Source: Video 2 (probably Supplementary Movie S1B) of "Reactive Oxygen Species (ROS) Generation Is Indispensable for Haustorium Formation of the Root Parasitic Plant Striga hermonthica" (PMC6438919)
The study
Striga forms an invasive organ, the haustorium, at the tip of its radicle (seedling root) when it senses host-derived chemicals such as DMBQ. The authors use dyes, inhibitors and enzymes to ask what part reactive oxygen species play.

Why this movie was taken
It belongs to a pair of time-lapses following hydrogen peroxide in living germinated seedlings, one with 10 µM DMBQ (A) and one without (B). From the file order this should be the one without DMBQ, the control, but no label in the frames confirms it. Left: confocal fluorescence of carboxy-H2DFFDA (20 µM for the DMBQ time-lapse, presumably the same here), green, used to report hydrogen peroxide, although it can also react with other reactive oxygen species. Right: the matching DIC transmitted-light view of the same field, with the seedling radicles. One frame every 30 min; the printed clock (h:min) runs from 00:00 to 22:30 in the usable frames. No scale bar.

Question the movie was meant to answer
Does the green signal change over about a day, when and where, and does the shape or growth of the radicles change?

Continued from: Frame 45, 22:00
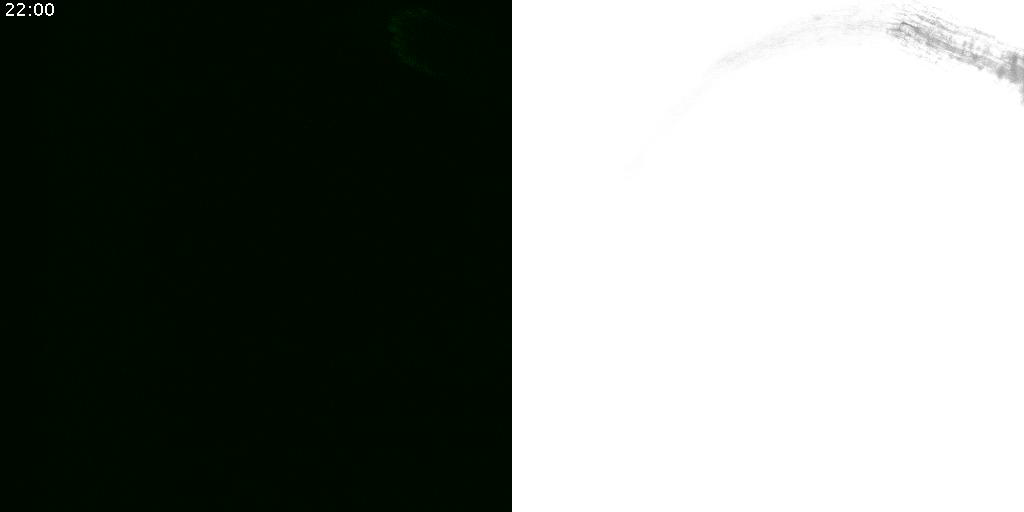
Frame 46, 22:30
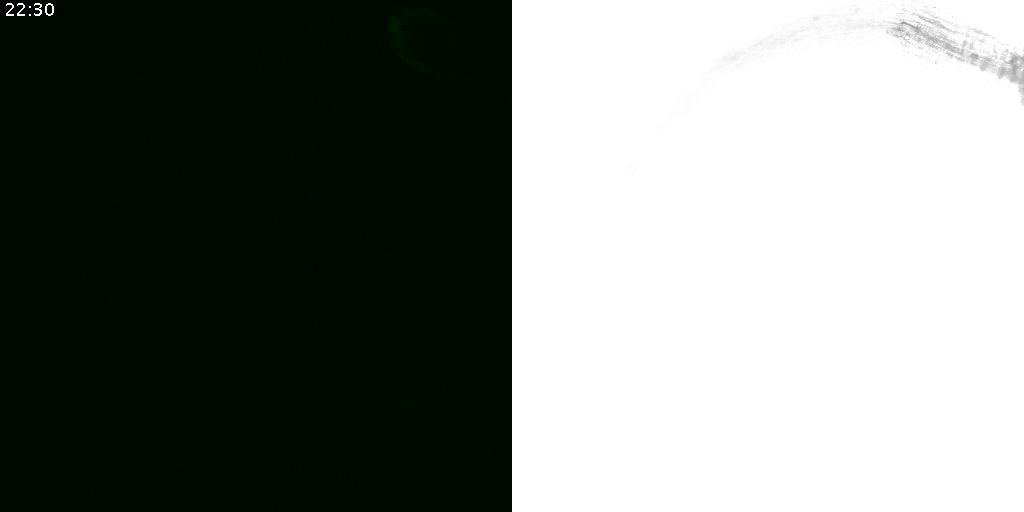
The second radicle shows no measurable extension in this last interval, the second in a row without clear forward gain. Its faint tip stays nearly in place, where its earlier pace would have carried it ahead by roughly a quarter of its width. Elongation may have slowed as reserves ran down or after a mechanical disturbance. The tip could equally be turning out of plane, or its true end may be lost in the overexposed light, so a growth stop is not established. The arc keeps its shape, while slight changes in the visible cell files probably reflect a small roll or focus change.

The first seedling remains absent, so it did not merely drift briefly out of view.

The weak fluorescence still traces a rounded outline at the place where the second radicle's focused shaft gives way to its blurred young stretch. A thin optical section through the surface of a radicle leaving the plane fits this best, though dye held by mucilage, or autofluorescence, remains possible. The outline built up slowly over the record and has not flared. Most of the extension occurred without a visible oxidative burst or haustorial hairs, as expected for the control.

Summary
A germinated Striga radicle lives on seed reserves and must find a host root before they run out. In other work, host quinones such as DMBQ induce a swollen, hairy haustorium at its tip. Here the two radicles mostly kept growing as searching rootlets. From 00:00 to 10:00, both elongated and bent near their tips, probably through water-driven expansion just behind the meristem, more on one flank than the other. At 10:30 the first seedling swung as a whole by about 45 degrees, a mechanical slip. Its tip then rounded up by 13:30, probably turning out of plane and hooking, though early swelling was not excluded; the seedling left the field at 22:00. The second radicle advanced about eight radicle widths by 21:30 along a widening arc that probably also left the focal plane, with no clear gain in the last two intervals. No haustorial hairs were seen, although overexposure hid fine detail. The H2DFFDA signal rose slowly and weakly where the radicles lay in the optical section, without a sustained burst.

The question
The movie answers in large part. The H2DFFDA signal changes little: the seed coat brightens until about 02:00, together with the transmitted light, then dims; a tiny spot at the first radicle's cap edge peaks at 04:00 and is gone by about 06:30; and a faint outline at the end of the second radicle's focused shaft grows from almost nothing at 04:30 to a weak but clear line by 19:30, as the end of the first radicle does after the swing. Low peroxide, slow dye loading or spontaneous oxidation could explain that build-up. The second radicle's tip leaves the optical section, so its peroxide is untested after about 07:30. Radicle shape does change: compare 00:00, 10:30 and 19:30 for the second radicle's elongation and curvature. The first tip's rounding and any late growth slowdown remain ambiguous. The companion recording confirms which treatment this is, because its radicle builds a haustorium: hairs ring a swelling tip by 04:30, and dye fluorescence in hairs and flanks rises strongly from about 07:30 onward. Set against that, these radicles lack hairs, and their signal stays far weaker, although one field per treatment and possibly different display settings limit the comparison.

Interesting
First, the second radicle turns persistently in one direction while its older shaft stays fixed. Sustained unequal flank expansion is fairly likely; whether gravity, surface contact or an internal rhythm drives it is unknown. Rotating seedlings, changing the substrate and blocking auxin transport, with cell-length tracking, would separate these.

Second, the rounded fluorescent outline beside the second radicle's shaft stays fixed where the focused shaft gives way to a blurred young stretch, close to where the tip stood at 00:00. The radicle's surface leaving the optical section is the likeliest cause; cap cells or mucilage left behind could also hold dye there. With DMBQ, the surrounding medium brightens too, while here it stays nearly flat, so the quinone or released peroxide may oxidise dye outside the cells. Z-stacks, unstained seedlings, and dye with DMBQ but no seedling would test these ideas.

Third, the first seedling slipped and later disappeared, while the second's shaft stayed put. Growth strain may overcome weak attachment in hairless seedlings; confidence is low, since fluid movement is equally possible. Comparing detachment under controlled flow, with and without DMBQ, would test whether haustorial hairs improve anchorage.

